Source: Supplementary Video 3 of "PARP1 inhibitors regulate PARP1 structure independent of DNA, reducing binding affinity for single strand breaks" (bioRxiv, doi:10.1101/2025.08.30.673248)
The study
The authors use atomic force microscopy (AFM) to look at single purified human PARP1 and PARP2 molecules, and test what NAD, its non-hydrolysable analogue BAD and PARP inhibitors (veliparib, olaparib, talazoparib) do to them, with and without DNA.

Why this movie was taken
It belongs to the high-speed AFM series of proteins adsorbed to mica in liquid, without DNA. The text cites Videos 2 and 3 together for PARP1 treated with NAD, BAD or veliparib; which treatment is shown here is not stated and is unsure. There is no fluorescence: colour is height (bar from -0.5 to 2.5, in nm; 0 is the mica surface, brighter is taller). Scans are 256 x 256 pixels at 300 lines/s, roughly 0.9 s each. The printed clock reads 0.00 s on the first frame and 110.60 s on the last. The scale bar is 50 nm at first and 40 nm at the end, and the field differs, so the file is probably several clips joined and the clock may restart.

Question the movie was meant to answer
What outline does each treated PARP1 molecule have, and does it change over time?

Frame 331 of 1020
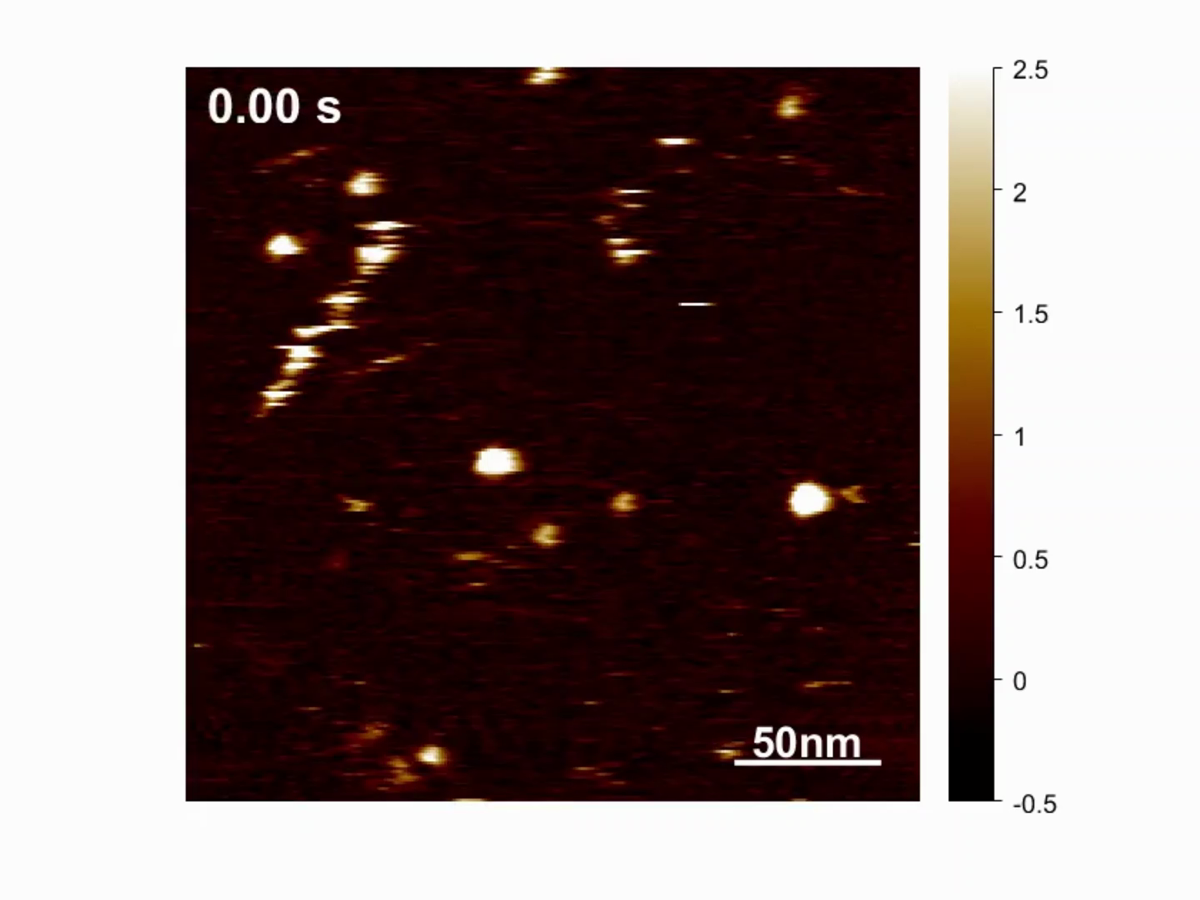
PARP1 is a roughly 113 kDa DNA-break sensor built as a chain: three zinc-finger domains, BRCT, WGR, and a catalytic region in which a helical domain (HD) covers the ADP-ribosyltransferase fold. From other work, its DNA-binding domains move independently until a break gathers them and loosens the HD, so NAD can be used to make poly(ADP-ribose) (PMC7913765). The title card before this clip, labelled 3B, names the treatment as veliparib, a small inhibitor of the nicotinamide site. Here DNA is absent, so the clip asks whether that ligand alone sets the molecule's overall shape and holds it over time.

At the start, the proteins are sparse and unevenly anchored to mica. Two compact particles, about 14-16 nm across and at or above the 2.5 nm height limit, are the firmest candidates for whole PARP1; tip broadening inflates their width. One has a low lobe beside it, perhaps an extended domain or a separate neighbour. Smaller particles, about 8 nm wide and 1.5-2 nm high, could be partly adsorbed molecules, domains or fragments. The stepped trail and one-line streaks probably record weakly held protein moving during the scan, so their outlines are not molecular shapes. Without an untreated comparison in this movie, compactness cannot be credited to veliparib.

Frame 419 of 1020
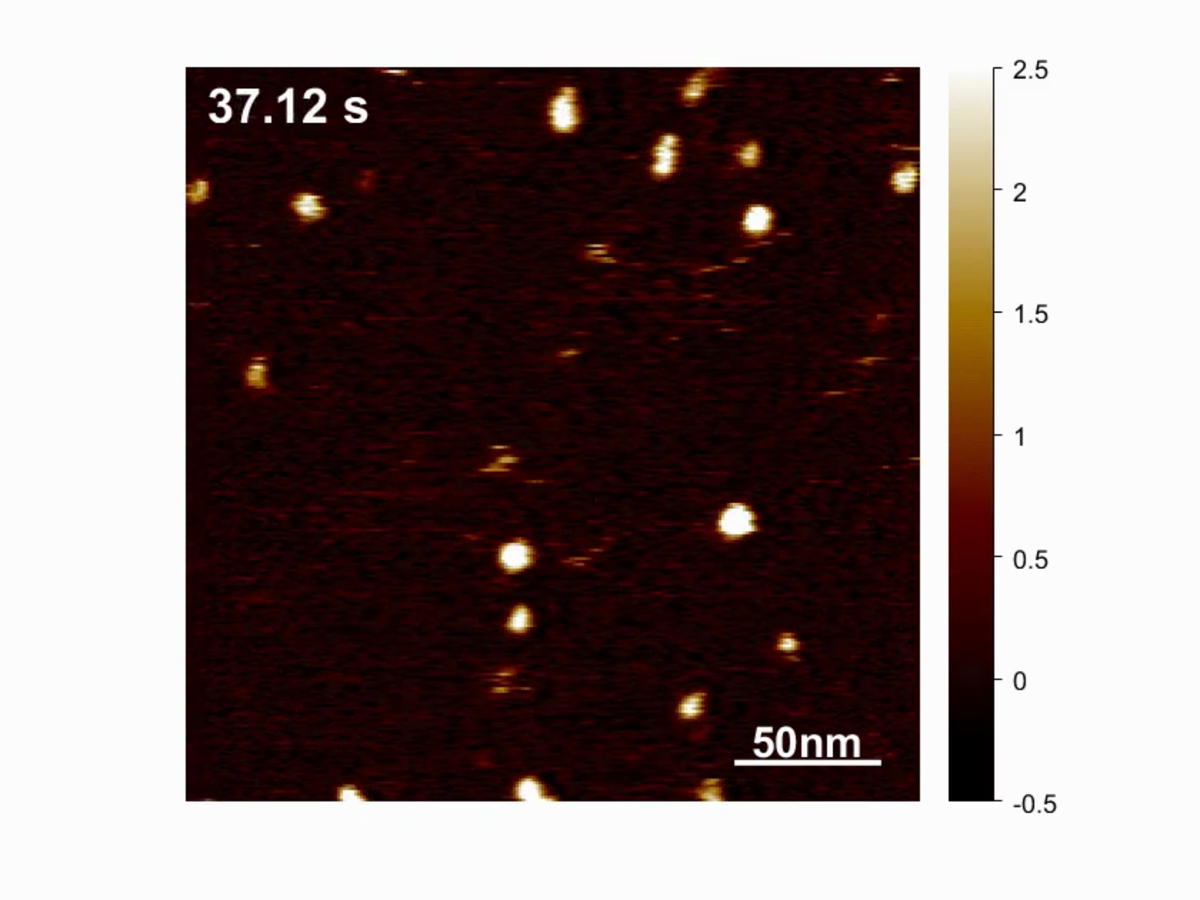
The two compact PARP1 candidates keep their tight outline while sliding on mica, which suggests their loosely linked domains stay packed even though surface attachment is weak. Both remain at the height limit and about 11-13 nm across at the end; one that looked wider along the scan direction is now round. Their separation first widens from 107 to nearly 120 nm within about 10 s, drifts back to 105-110 nm, then falls to about 77 nm after 28 s, as the right one slides inward and the left one jumps by nearly 20 nm at 34-36 s to sit beside a small protein. Uniform stage drift cannot explain that. The side lobe beside the right one is gone, favouring a passing neighbour over a lasting extended domain.

More protein now sits long enough to image, although another stepped trail crosses at about 20 s, so some remains very loosely held. These newcomers probably adsorbed from solution or diffused in. Two are elongated, about 10 by 15 nm, one with two lobes: either less compact PARP1, paired particles, or motion during the scan. Shape therefore persists in the best-tracked molecules but varies across the population, and ligand cannot be credited with either.

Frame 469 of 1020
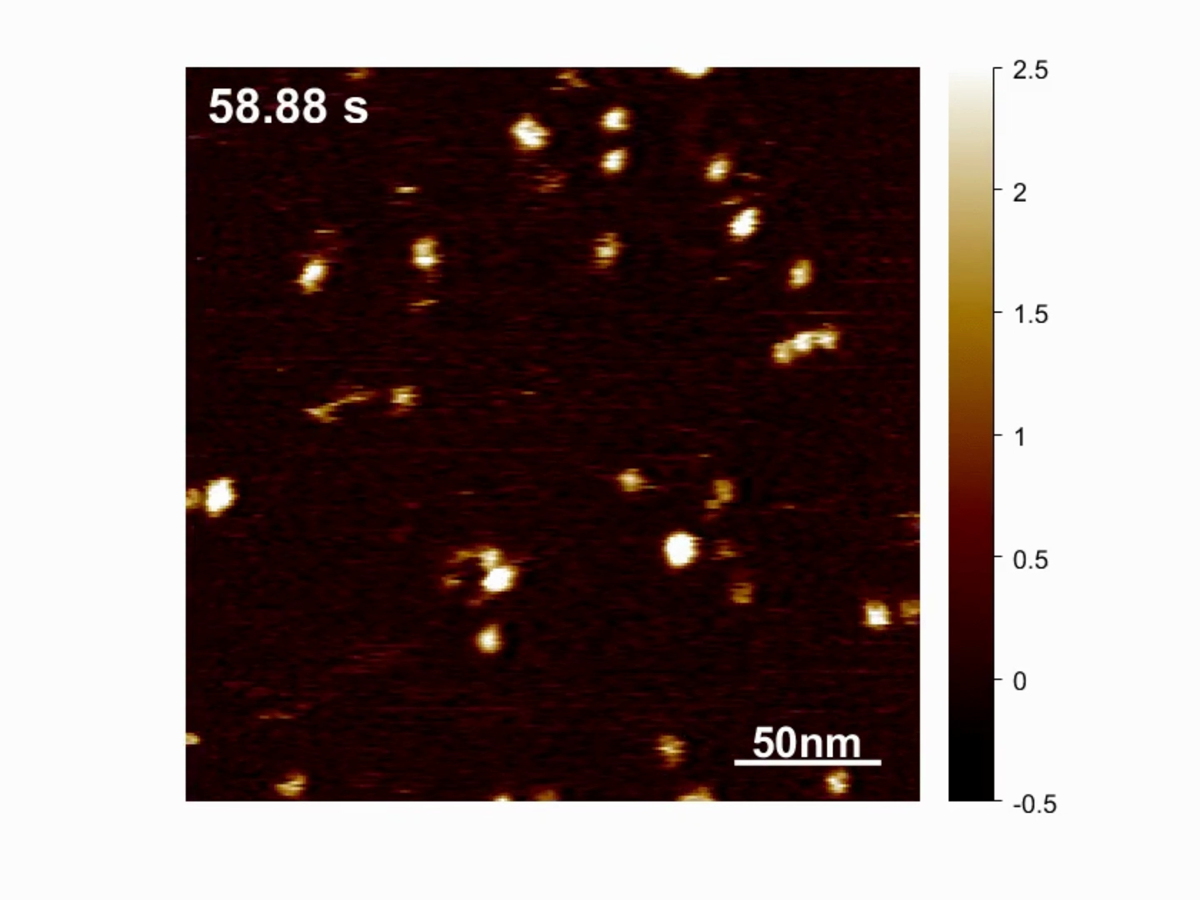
One apparently extended shape from the last note comes apart, which favours two touching particles over one open PARP1. The two-lobed particle near the top resolves into two spots by about 45 s, closes into one body again at 47.4 s, parts by 48.6 s and is about 30 nm apart at the end. Linked domains could reopen once, but so wide and lasting a gap suggests independent diffusion.

The right-hand compact candidate stays about 12 nm wide at the height limit as the pair closes from 77 to 63 nm. The left one also stays tall, but fainter material appears above it, vanishes and returns. This may be a mobile domain or a weakly held neighbour. A smaller companion stays about 21 nm below it, so the two may be tethered or simply pinned nearby.

Protein keeps accumulating, probably by adsorption. A tall compact body appears at 57.6 s with a small particle some 20 nm away, and one scan later a three-lobed chain about 22 nm long lies at its place. One PARP1 may have strung out its domains, the small particle may have joined, or the protein may have moved during the scan. Compactness is persistent, not universal.

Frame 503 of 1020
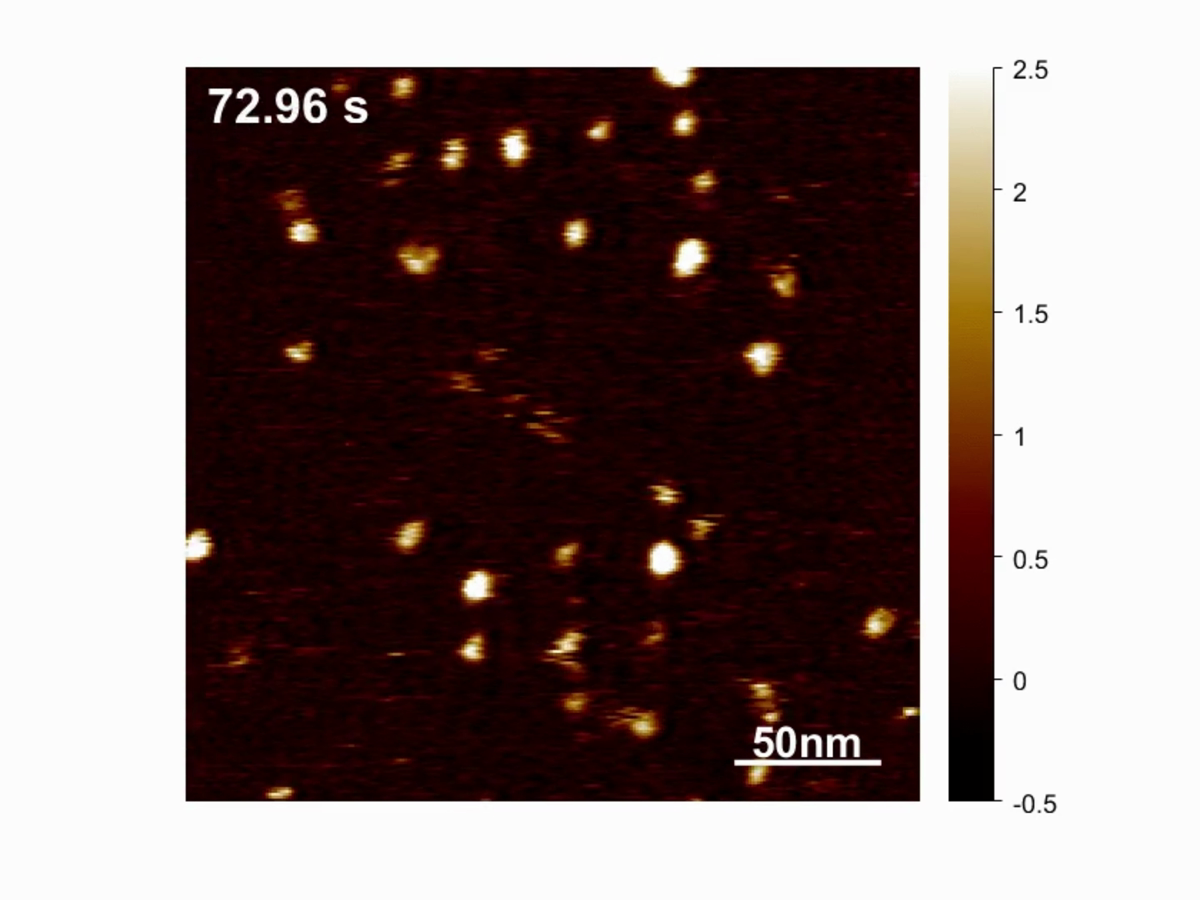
The two compact PARP1 candidates now hold both shape and spacing: they stay round, about 11-12 nm wide and at the height limit, 63-68 nm apart, so their earlier approach has stopped. Both shift about 6-7 nm in step with the small companion, which fits shared drift of pinned molecules and removes the need for a tether. The faint material above the left candidate is gone by 64 s, while a mobile particle appears between the two. That favours a weakly held neighbour over a PARP1 domain swinging out.

Extended outlines prove temporary. The three-lobed chain shortens within seconds and ends as one compact particle about 12 nm wide: either flexible domains folding back, a partner leaving, or scan-time motion. A tall particle above it lengthens around 69-70 s, then rounds up with a larger footprint; a nearby particle disappears as it lengthens, so two proteins probably met. Contact between molecules can therefore mimic opening and closing, and what the ligand contributes remains untested.

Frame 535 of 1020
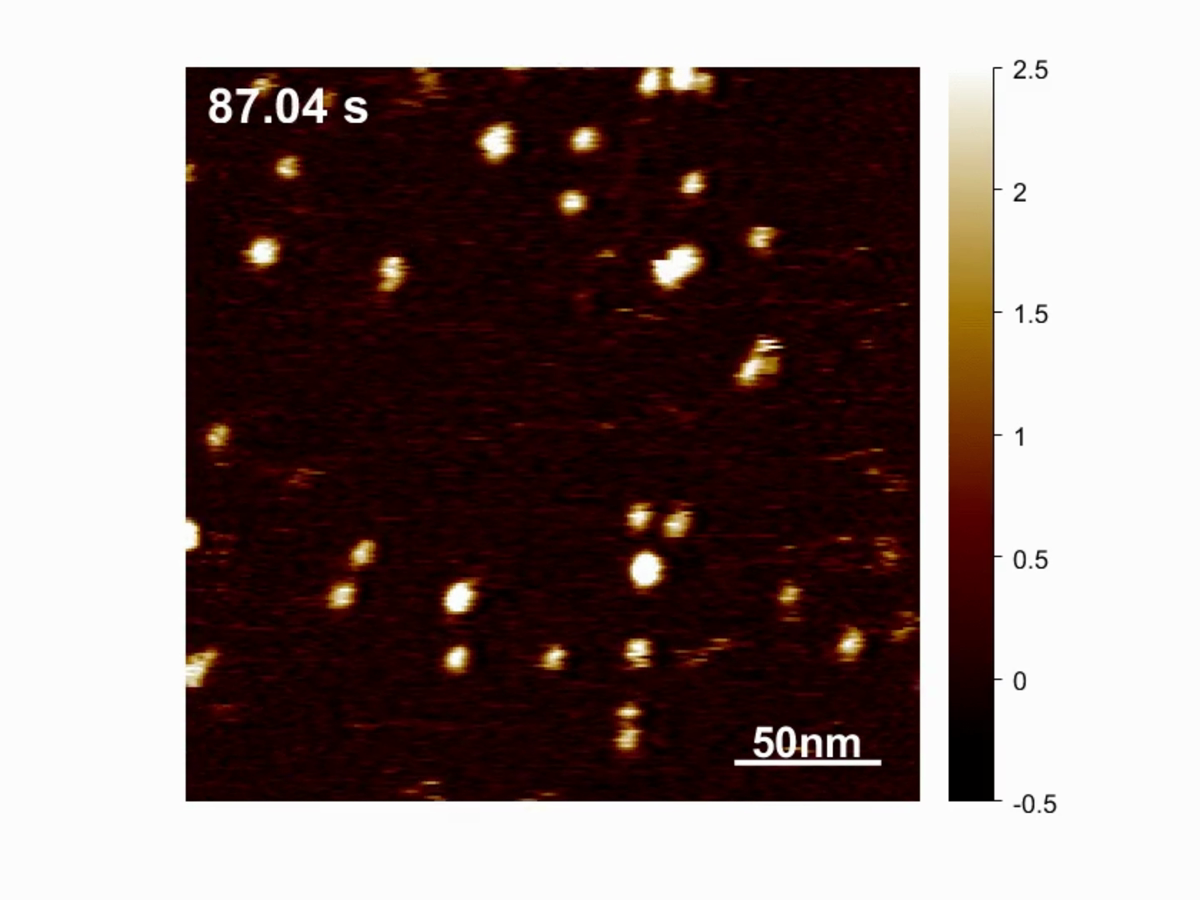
The two firmest PARP1 candidates stay compact while neighbours change shape. They remain 64 nm apart and at the height limit, moving about 7 nm with the small companion, so shared drift explains their motion. Small particles vanish from beside the right one and reappear without merging with it.

The compact particle derived from the earlier three-lobed chain lengthens again from about 75 s and is irregular, roughly 20 nm long, at the end; its rounding was a passing state, not a settled fold. The taller particle above it also becomes two-lobed and about 20 nm long, remaining so from 79 s. Two proteins in lasting contact would explain its bulk, but domains shifting within one PARP1 cannot be excluded.

A lower particle sheds a spot near 77 s, yet its remainder keeps changing outline, leaving room for real flexibility. Particle number no longer clearly rises, so arrivals and losses may now roughly balance.

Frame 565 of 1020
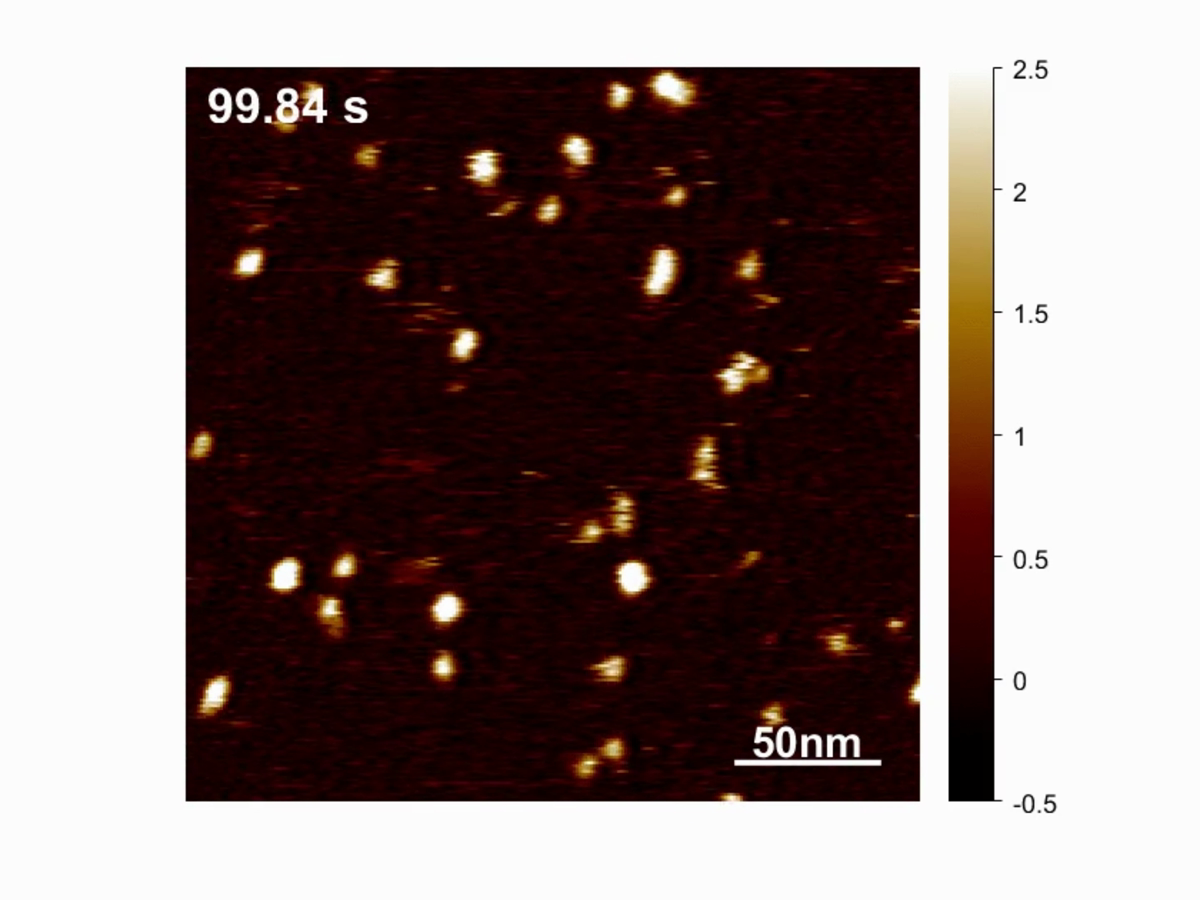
Compact PARP1 candidates keep their outline even when one moves freely. A tall particle enters from the left edge, jumps about 20 nm between 94.7 and 97.3 s, and ends round, so compactness does not require a fixed surface site. The two firmest candidates stay about 11-12 nm wide and 64 nm apart, shifting together by 5 nm through drift. Small neighbours rearrange beside the right one without joining it.

A smaller particle at upper left gives the best hint of internal flexibility. It parts into two low lobes about 12 nm apart at 92.2 s, is one body again a scan later, curves, becomes compact at 96.0 s, stretches to about 17 nm at 98.6 s and is compact once more by 99.8 s. Linked domains could do this, as could two loosely held fragments; the stretch is streaky, so movement under the tip may add to it.

The bulky two-lobed particle turns upright and becomes a smooth rod about 18 nm long. Having lasted some 20 s, it shows that an extended outline can persist; a tight pair or one elongated PARP1 fits. A tall compact particle appears only in the last scan, probably newly adsorbed.

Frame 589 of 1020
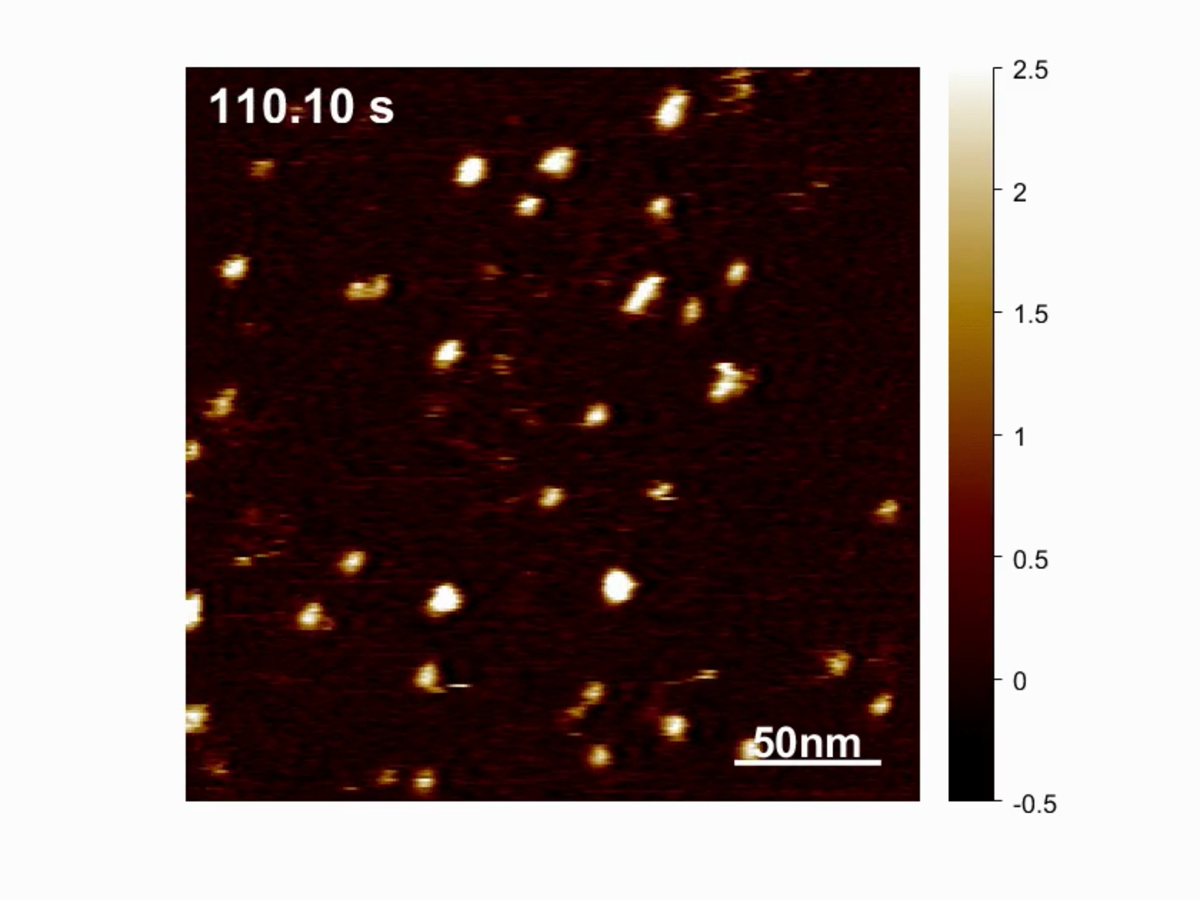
PARP1's best candidate for real flexibility opens again. The upper-left particle is compact through about 104 s, then loses height, splits into two faint lobes by 107.5 s, shortens at 108.8 s and ends as a low arch about 15 nm long. Repeated opening that spreads material sideways is what flexibly linked domains would do, so this strengthens the earlier hint. Small mobile particles pass close by at 105-107 s, however, so a neighbour joining remains possible.

The left firmest candidate briefly becomes lopsided around 101-102 s as it steps about 5-6 nm toward the right one, then is compact again; their spacing stays near 60 nm. Its small companion ends about 27 nm away instead of 20, further evidence against a tether. Another tall molecule turns irregular while moving, is round at 105 s, then reaches the left edge: motion during the scan probably distorts outlines temporarily.

The rod mostly keeps its 18 nm length, but a small protein moves in beneath it, and at 108.8 s the rod looks broken into a rounder body with a lobe at its side. It is a rod again one scan later. A touching neighbour or a brief opening would both fit, so even this shape is not rigid.

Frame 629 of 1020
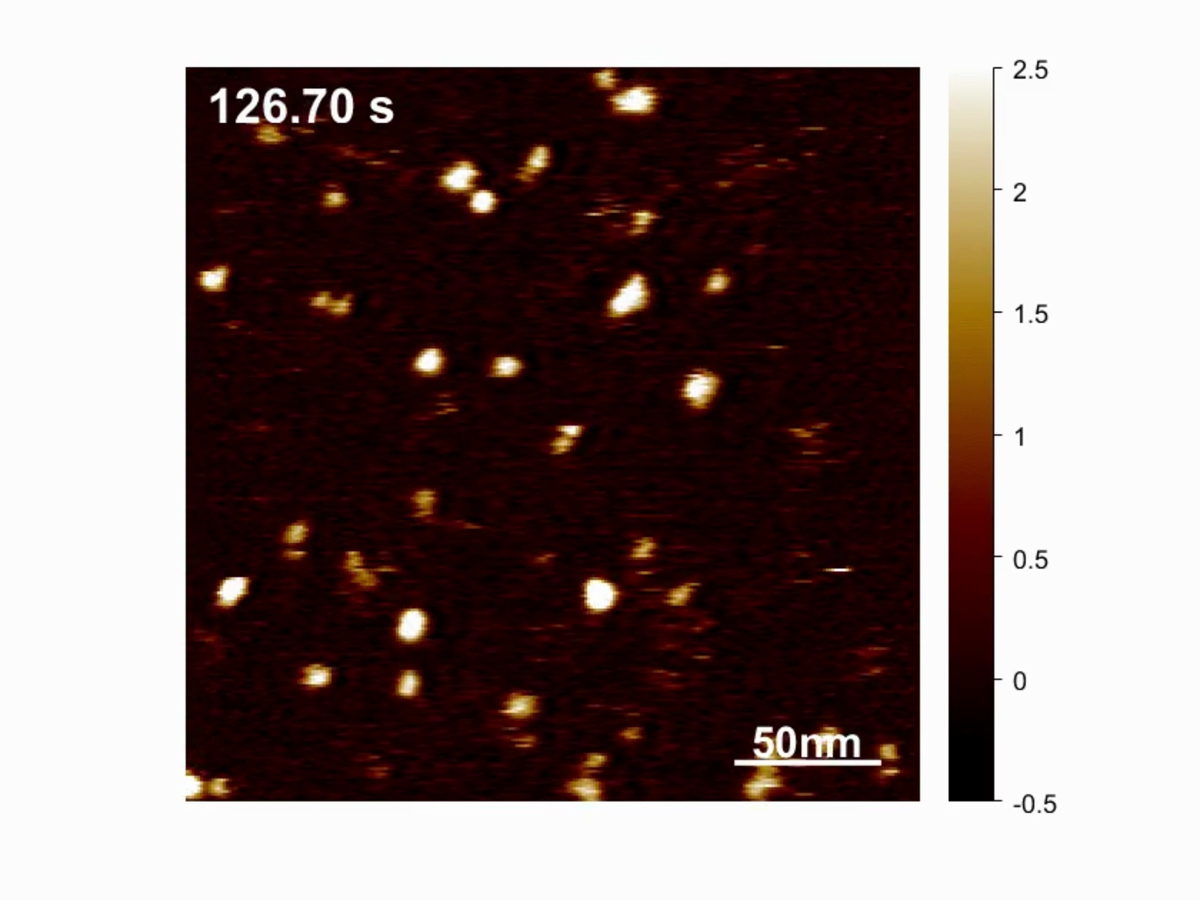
Two neighbouring proteins show how contact can imitate a shape change. A small particle touches a tall one near the top at 112.6 s, stands about 17 nm away by 113.9 s, closes again to 11 nm at 120.3 s, and the pair looks like one enlarged particle at 122.9-124.2 s before showing as two spots about 12 nm apart at the end. Weak association or crowding would explain this meeting, parting and meeting again without either protein refolding.

The upper-left flexible candidate closes around 115-118 s, then shows two low lobes again from 125.4 s. This further opening strengthens the case for linked domains that repeatedly separate and repack, though two bound fragments remain possible.

The rod shortens to about 15 nm and becomes oval from 115 s, then partly elongates again, so its extended outline can be lost and regained. The irregular particle below it ends nearly round. The two firmest candidates stay compact as their spacing returns to about 65 nm, and the tall left-edge molecule moves inward and is also compact. Such persistence suggests a tightly packed state, but does not show that ligand causes it.

